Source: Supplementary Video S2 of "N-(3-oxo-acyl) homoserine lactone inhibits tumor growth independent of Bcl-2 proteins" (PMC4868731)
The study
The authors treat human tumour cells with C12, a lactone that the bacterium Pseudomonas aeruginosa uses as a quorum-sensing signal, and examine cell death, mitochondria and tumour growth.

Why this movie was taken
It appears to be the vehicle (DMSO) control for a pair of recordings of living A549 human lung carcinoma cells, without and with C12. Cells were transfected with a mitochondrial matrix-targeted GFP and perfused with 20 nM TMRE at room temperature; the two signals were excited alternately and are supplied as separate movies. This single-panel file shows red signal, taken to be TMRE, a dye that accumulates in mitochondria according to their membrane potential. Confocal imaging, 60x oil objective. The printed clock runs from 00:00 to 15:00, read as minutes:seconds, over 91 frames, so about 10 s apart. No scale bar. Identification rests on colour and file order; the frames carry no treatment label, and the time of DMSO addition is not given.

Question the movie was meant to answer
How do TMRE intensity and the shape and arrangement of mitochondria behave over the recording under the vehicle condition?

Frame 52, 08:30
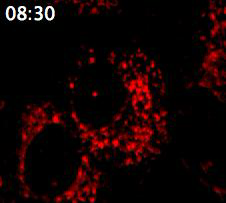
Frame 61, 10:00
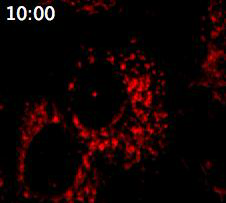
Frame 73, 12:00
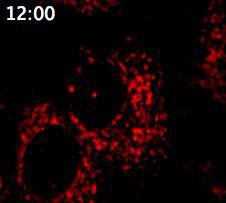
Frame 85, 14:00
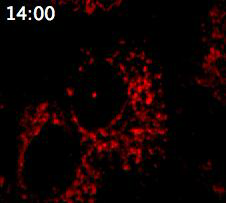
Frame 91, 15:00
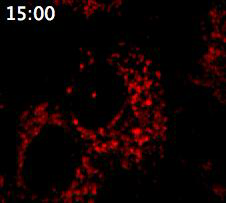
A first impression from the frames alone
One isolated mitochondrion briefly loses about half its TMRE and recovers while staying in place. My notes record that this organelle lost nearly half its TMRE between 14:00 and 14:10, stayed dim at 14:20 and regained most of it by 14:50. Its parallel matrix GFP stayed nearly level and its neighbours did not dim. The sheets confirm that it stays in place and is still charged at 14:00, 14:30 and 15:00, but they do not include the 14:10 and 14:20 frames. Dye loss without GFP loss or movement is what a reversible depolarisation of a single organelle predicts. Such flickers are known in other cells. The trigger here is unknown: brief permeability-pore opening, a local calcium load, a burst of ATP synthesis or light-induced oxidants are all possible. The organelle's isolation against a dark nucleus makes it a rare clean single-mitochondrion readout, and similar flickers inside the crowded mass would be invisible at this resolution.

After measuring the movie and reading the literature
A single mitochondrion briefly dims, then recovers
In one drug-free control lung cancer cell, one isolated mitochondrion lost about 45% of its voltage-dye signal within 10 seconds and had regained most of it 40 seconds later, without moving or losing its green marker; such brief flickers are well known in other cells.

Cause and mechanism are untested: this is one cell, one voltage dye, 10 s sampling and a compressed export. What follows claims one event securely, and a few more in the same cell.

The first reader's observation holds. A lone mitochondrion over the upper cell's nucleus can be followed by matrix GFP through all 91 frames. From 14:00 to 14:10 its TMRE drops 46% (41% in luma), stays low at 14:20, reaches 78-80% at 14:30-14:40 and 91% at 14:50, then 86% at 15:00; GFP falls 6%, within its noise. No earlier step in 83 intervals exceeded about 15%.

Artefacts were tested. The 59 matched bodies change by a median of -1.4% at that step; field brightness is ordinary and the spot's centre and width barely change. The spot sits beside a compression-block edge, but simulated compression along its path gives at most a 12% step, and about 2% here.

A second isolated body at upper right shows no TMRE at frames 87-88 and refills from 89; its GFP is 2-13% lower while dark, although 43% lower at frame 90. An automatic search gives 14 recovering dips of at least 35% in isolated bodies, against one upward transient and no GFP dip. Inspected one by one and not blinded, only 4 of the 14 look clean, this event included; the rest are crowded, blurred or changing shape. With the second body, which the search missed, that is 5 bodies in one cell. The C12 movie also gives dips, but 6 upward transients against 13, so it is not a clean repeat.

Loss and return of a voltage-dependent dye with the matrix protein in place is best read as reversible depolarisation (inferred, about 87%). All 14 isolated hits come after frame 46. That would suit accumulated light, since illumination of TMRM provokes cyclosporin-sensitive flickering in myotubes; but a GFP step near frame 52, weaker late signal and vehicle addition at 5 minutes leave it open. GFP retention does not exclude a small-solute pore.

The source paper plots only whole-cell TMRE and shape in Supplementary Figure S5 and does not mention such events. They are well known: HeLa mitochondria flicker with TMRM loss and single astrocyte mitochondria with TMRE loss. What is left as new is an A549 example. The deciding experiment is imaging at 1 s or faster at several laser doses, with and without cyclosporin A.

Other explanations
Focus or axial movement (about 5%): GFP should dip alike and fell only 6%; a two-frame wobble timed between the alternate exposures is contrived but not excluded. Compression artefact (about 3%): the spot lies beside a block edge at x=96, yet luma falls 41% and simulated compression gives at most 12%. Whole-frame fault (<1%): neighbours level. Bleaching (<1%): it recovers. Dye redistribution or quenching change without voltage change (about 4%): TMRE alone cannot exclude it. Among triggers - permeability pore, proton leak or pH-flash event, local calcium load, ATP-synthesis demand, photo-oxidants - the movie cannot choose. GFP retention argues against matrix rupture, not against a pore with a 1.5 kDa limit.

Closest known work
PMC3981180 (opened at passages), nearest: HeLa, TMRM with a matrix pH probe; 64 local spontaneous depolarisations, all with pH rises, 96% transient. Same: tumour line, local reversible loss of a cationic dye. Differs: pH readout, OPA1 dependence, connected network regions. PMC3228761 (opened at passages): astrocytes in 10 nM TMRE, transient depolarisation of individual mitochondria, 14 mitochondria; says such events occur in neurons, cardiomyocytes, smooth muscle and COS-7. Same dye and scale; differs in cell and ion readout. PMC4244163 (opened at passages): illuminating TMRM-loaded myotubes induces flickering, virtually abolished by cyclosporin A; differs in cell, 2 s interval, no second stain. PMC8278022 (opened at passages): calls these events widely observed from plants to mammals. Left as new: only an A549 example with GFP as companion marker; no A549 report found in limited open-access searches.

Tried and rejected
Block-edge/chroma artefact: rejected with luma and a simulated spot. Fixed box replaced by GFP-centred tracking. Loose thresholds: at 25%, 68 dips against 22 upward jumps, so small dips are not trusted. The earlier count of 34-35 dips in all bodies is not claimed as flickers, because many lie in crowds; 14 isolated automatic hits were looked at one by one and 4 kept, plus one seen outside that list (x 123, y 42). C12 repeat narrowed: upward controls 11 overall and 6 isolated, swapped control 10 overall. Exact zero TMRE in the second body may be clipping or compression of a weak residue. Rise in rate: not claimed.

